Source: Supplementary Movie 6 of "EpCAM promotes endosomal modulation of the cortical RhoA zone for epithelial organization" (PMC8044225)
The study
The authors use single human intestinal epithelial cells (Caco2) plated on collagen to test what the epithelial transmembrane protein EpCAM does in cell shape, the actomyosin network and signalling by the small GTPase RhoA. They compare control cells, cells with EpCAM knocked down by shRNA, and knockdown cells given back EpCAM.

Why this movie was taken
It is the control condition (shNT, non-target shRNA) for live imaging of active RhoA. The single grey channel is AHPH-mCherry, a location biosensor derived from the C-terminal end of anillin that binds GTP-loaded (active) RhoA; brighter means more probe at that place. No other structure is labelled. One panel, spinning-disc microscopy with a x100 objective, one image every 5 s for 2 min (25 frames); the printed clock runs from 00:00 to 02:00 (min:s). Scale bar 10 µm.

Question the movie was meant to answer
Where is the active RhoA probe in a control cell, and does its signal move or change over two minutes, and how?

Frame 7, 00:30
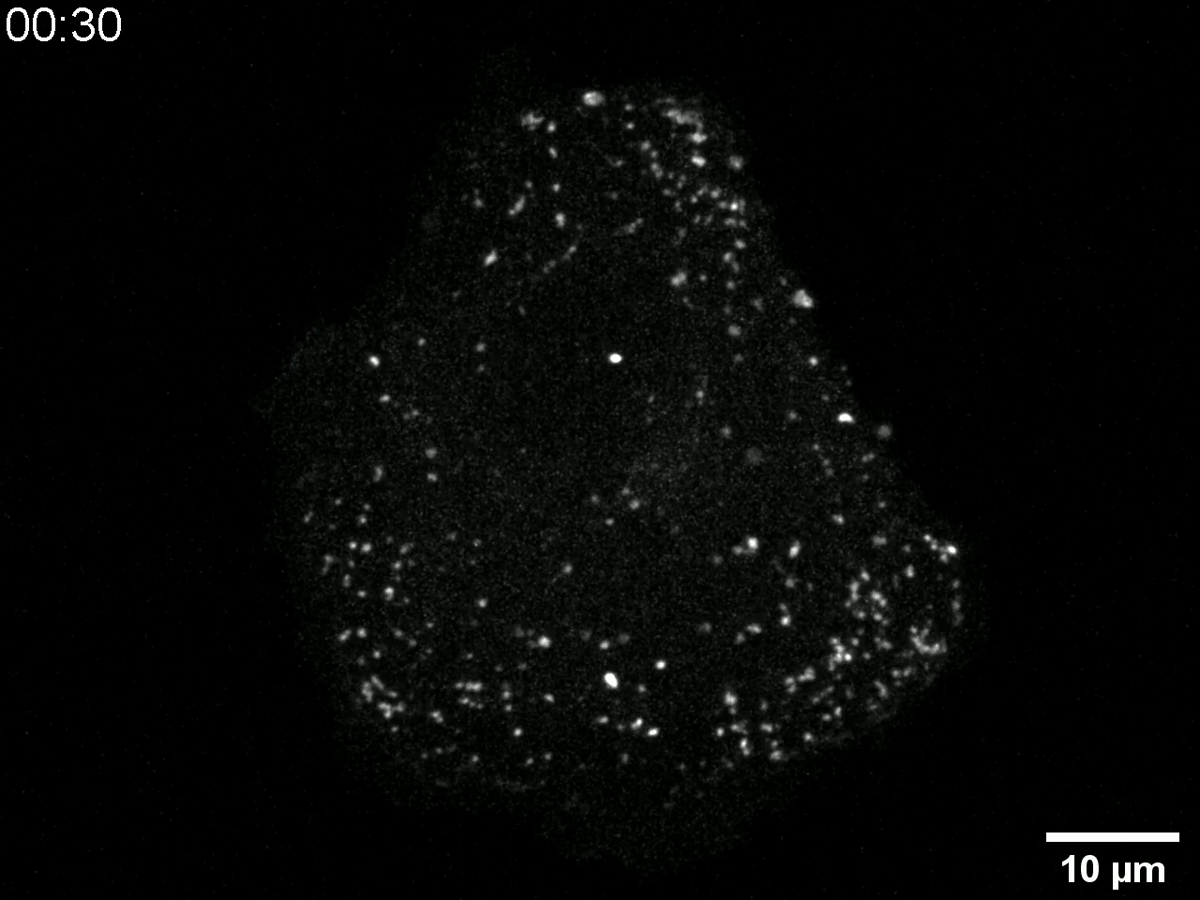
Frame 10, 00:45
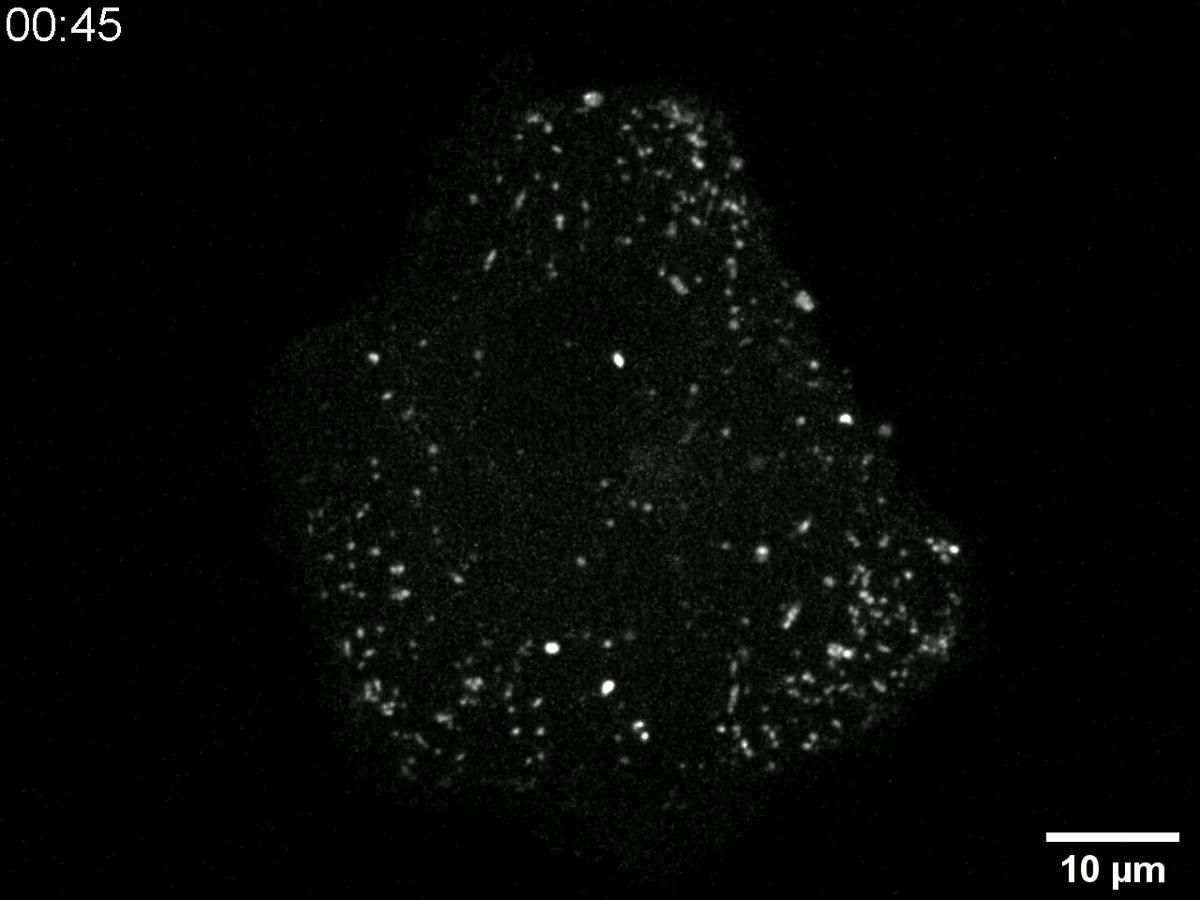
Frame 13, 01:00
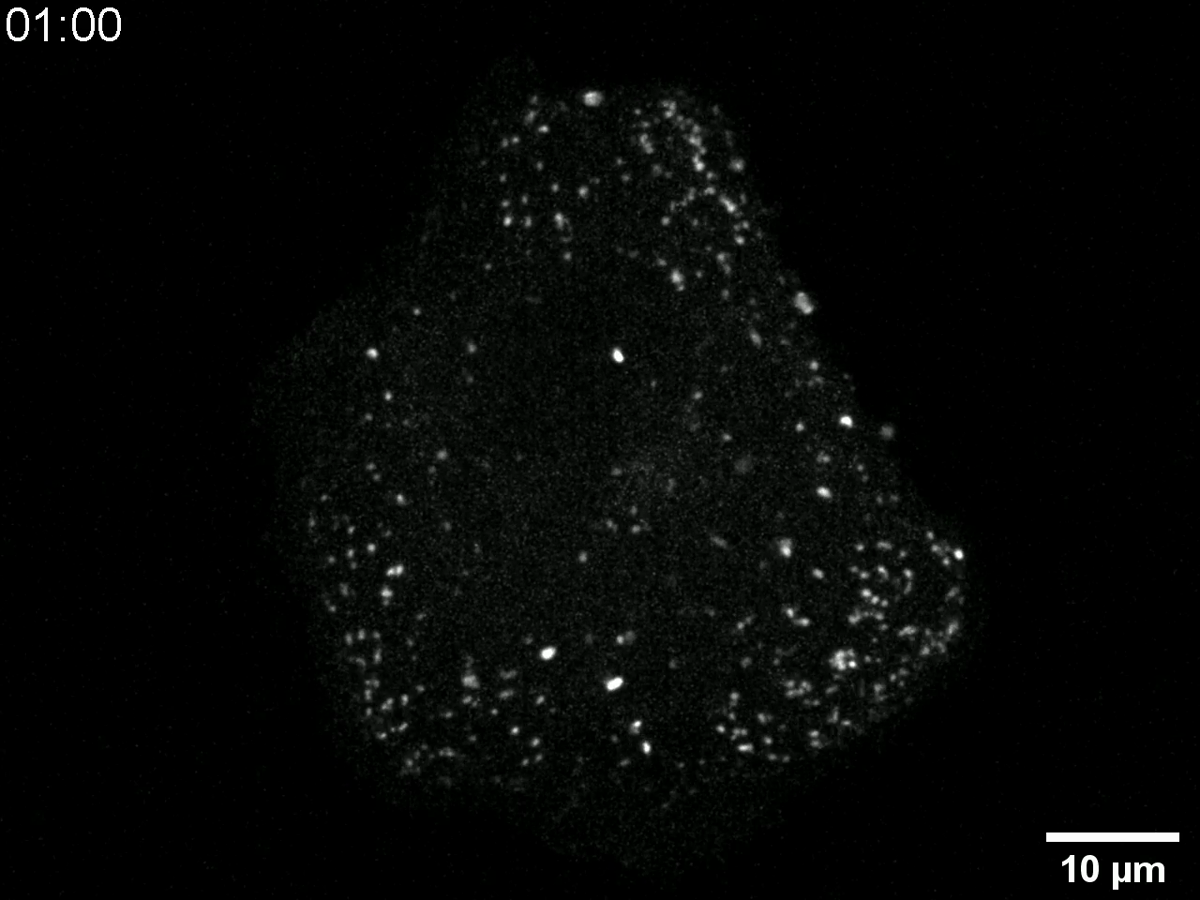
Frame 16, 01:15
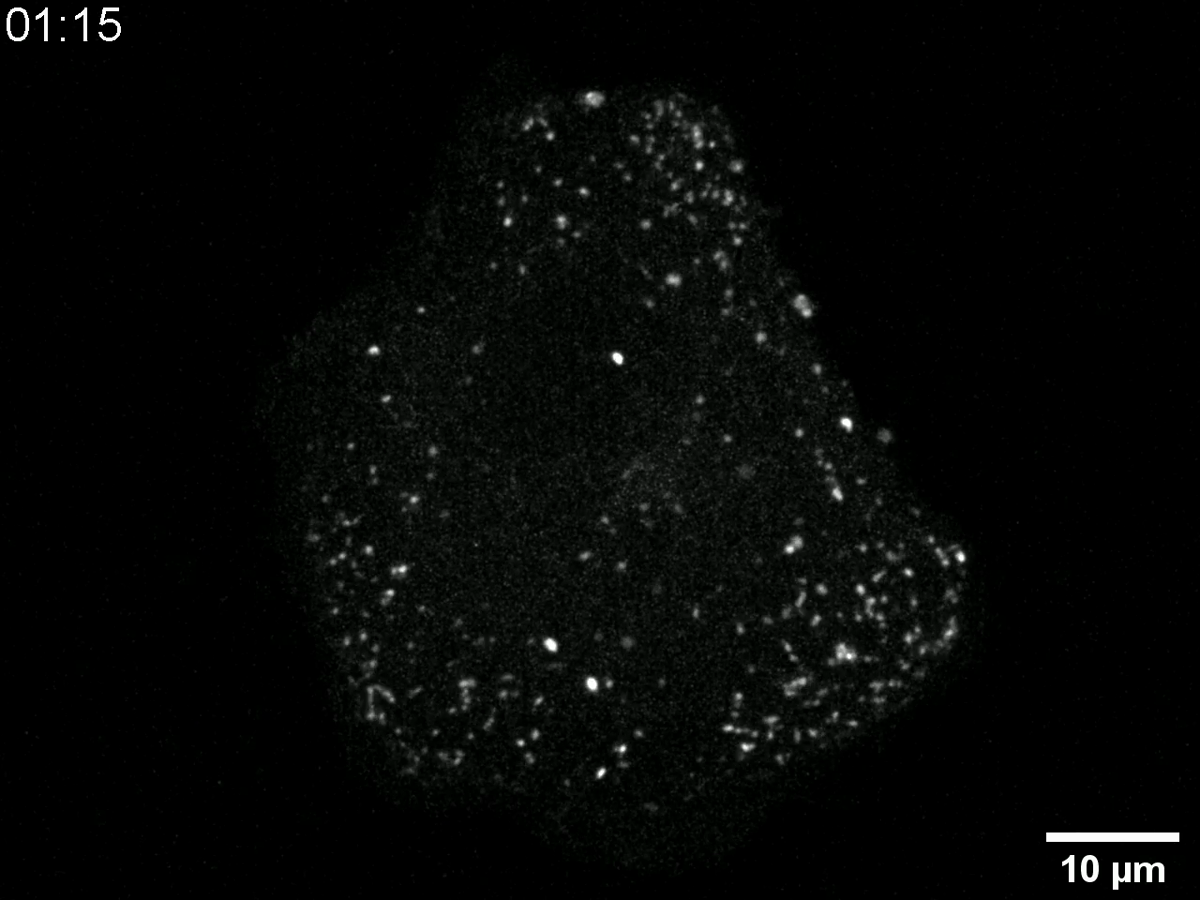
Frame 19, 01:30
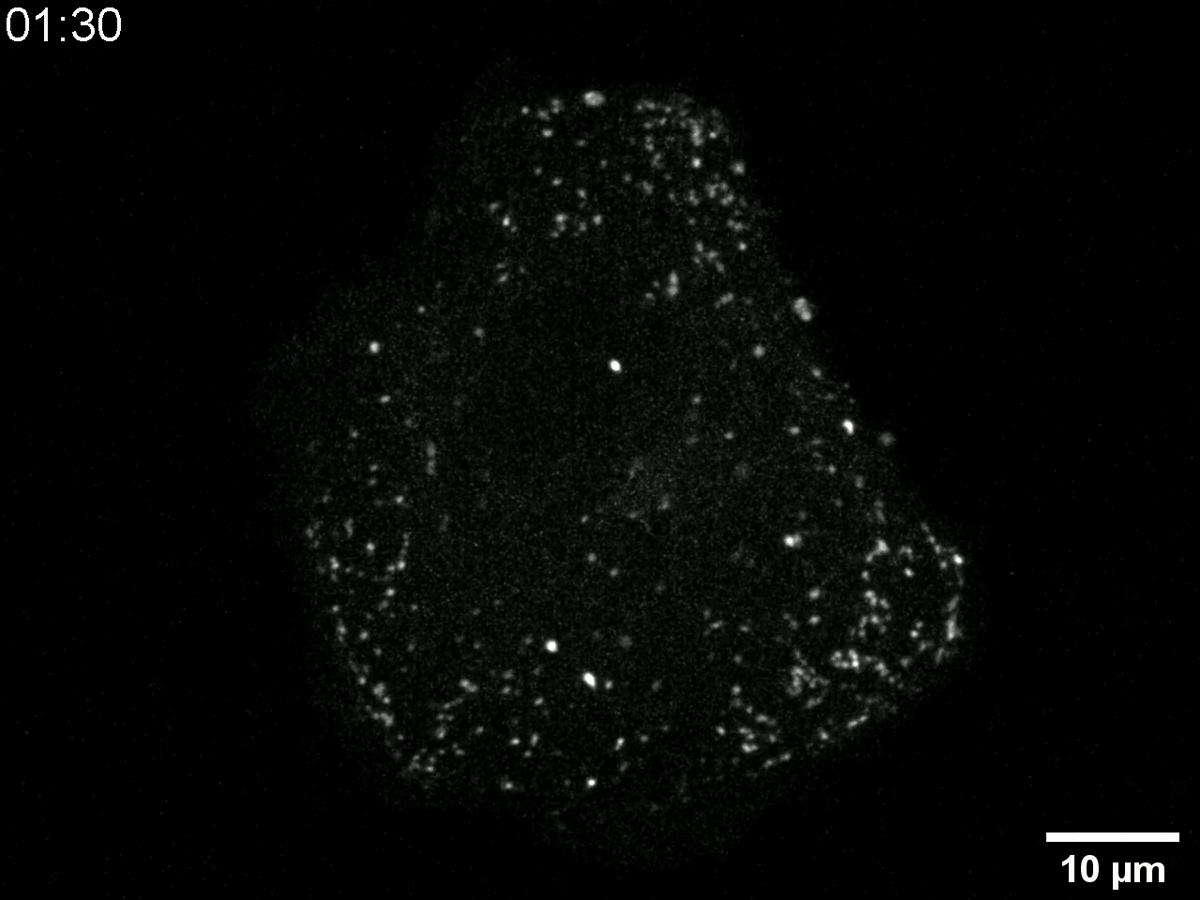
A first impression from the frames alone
Probe moves outward at two separate corners, and edge puncta give way to hazy cortical patches. Seen: puncta gather at the very edge of the crowded basal corner from about 00:25 and of the other basal corner from about 00:45. By 01:40-02:00 each tip holds a hazy patch about 2 µm across, where single puncta are no longer resolved. By the notes' measurements, the tips gain about 60% and 100% while the zones just inside lose about 40% and 20%. The outline does not visibly move. Inference: punctate carriers may hand active RhoA to the plasma membrane at corners, turning a vesicle pool into a cortical zone. Alternatives are local GEF activation, crowding below the resolution limit, or the edge tilting into focus. The two corners change within the same two minutes, which suggests a shared cause but could be chance.

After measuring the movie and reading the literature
Active-RhoA probe builds up at two corners
In one control gut epithelial cell filmed for two minutes, a probe for active RhoA, a protein switch for cell contraction, rose about 2.4-fold at the tips of two corners while falling a few micrometres inside; this was not seen in the four other movies checked, and the cause, including any delivery to the cell membrane, is untested.

What cannot be shown comes first. The proposed handover of active RhoA from vesicles to the plasma membrane needs a membrane marker, a second label and faster imaging; none exists for this movie. The one motion test available did not support it. The rise itself was seen at two corners of one cell, and in 0 of 4 other movies measured.

RhoA is a switch that makes cells contract. In these Caco2 cells the probe for its active form sits on hundreds of moving spots, which the paper assigns mainly to Rab35/EHD1 recycling endosomes.

Within 3 µm of each tip the mean signal rises about 2.4-fold while the cell dims by 10%, and the eight largest gains among 120 overlapping rim windows fall at these two corners. The band 3-4 µm inside loses about 40%. Drift, global refocus and outward edge advance do not explain it. The left patch lies 1-3 µm inside the edge, not at the margin, and the corners follow different time courses, so a shared cause is not supported.

The change to haze is overstated. Smooth patches appear late, but bright spots remain within them, and equally uniform clusters occur elsewhere and earlier. Crowding below the resolution limit is enough.

Did spots move outward? Tip and inner signals are anticorrelated in time at both corners, which favours redistribution. Against it, the inner loss covers only about half of the tip gain, regional totals rise 8% and 20% after bleach correction, and across the rim outer gain and inner loss are unrelated. Tracked spots show no outward drift, though the tracker cannot resolve the 0.2 µm/min needed. Local activation, and a small tilt or retraction, remain open: the dim level rises slightly at both tips and the edge ends slightly further in.

Other cells urge caution. In the rescue cell the measured corners fade, with their background. In the Movie 9 control the tip retracts, and its largest gain goes with a 1.5-fold rise in EHD1, as geometry would give. Two knockdown cells show smaller rim changes, a weak negative.

The paper plots speed and displacement only. Supplementary Fig. 9 shows still images with dense probe at edges and tips, unremarked. Edge RhoA activity that changes at this scale is known in other cells. What is left is a modest example from one cell, with its cause untested.

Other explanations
1) Local tilt, thickening or slight retraction bringing more probe into the section, about 22%. For: dim level rises at both tips and the edge ends slightly further in; in Movie 9 the largest tip gain goes with a 1.5-fold EHD1 rise; Movie 8 corners fade with their background (20th percentile 13 to 2). Against: tip mean rises far more than the dim level; sharpness flat.
2) Local RhoA activation and probe recruitment at the corner cortex, about 20%. For: tip gain exceeds inner loss; no outward drift of linked puncta; diffuse material at the right tip in frames 22-25. Against: outer/inner anticorrelation in time; no second probe.
3) Fusion of carriers with the plasma membrane (first reader's preferred reading), about 7%. For: the paper places the probe in fast-recycling endosomes. Against: no punctum seen to flash and spread; puncta persist; 5 s and one label cannot show it.
4) Chance fluctuation in a crowded, moving population, about 6%. For: N = 1, chosen after viewing, outer/inner changes uncorrelated across the rim. Against: the eight largest gains fall in two places.
Bleaching and drift are excluded as causes of the gain. A shared cause for the two corners is not supported: their time courses differ.

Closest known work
Nearest opened: PMC8044225 (source): same cells and probe, mobile AHPH endosomes, EpCAM-dependent release from Rab35/EHD1 compartments, unremarked static clusters at edges and tips. Left as new: only the two-minute rise at two corners of one cell.
PMC4766498 (passages opened): FRET sensors in REF52 fibroblasts; RhoA activity in a gradient several µm wide at the edge, changing with protrusion and retraction. Same: edge RhoA activity changes at micrometre scale. Differs: FRET, drug or growth-factor pulses, no vesicles.
PMC5662599 (passages opened): FRET in neural crest; high RHOA activity at the rear, fluctuating in front protrusions. Differs: no puncta.
PMC7710677 (opening only): GEF-H1-amplified Rho contraction pulses; a candidate for local activation. 
PMC12227070 (opening only): Rab25 recycling endosomes placed at the periphery drive F-actin; no RhoA probe.

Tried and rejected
Rejected as cause of the gain: whole-field drift, repeated frames, bleaching; a global focus change while the patches form; outward edge advance.
Rejected claims: haze as a unique texture; constant regional total as proof of transfer (bleach-corrected totals rise 8% and 20%); corner-specific centroid shift (the dim left margin shifts more, -0.6 µm); Movie 8 fading as the reverse event (background lost too); Movie 9 tip as a lasting patch (it retracts; fixed-window signal falls to a quarter).
Inconclusive: puncta drift.
One script stopped for memory in a check and its Movie 11 part was redone in a check.

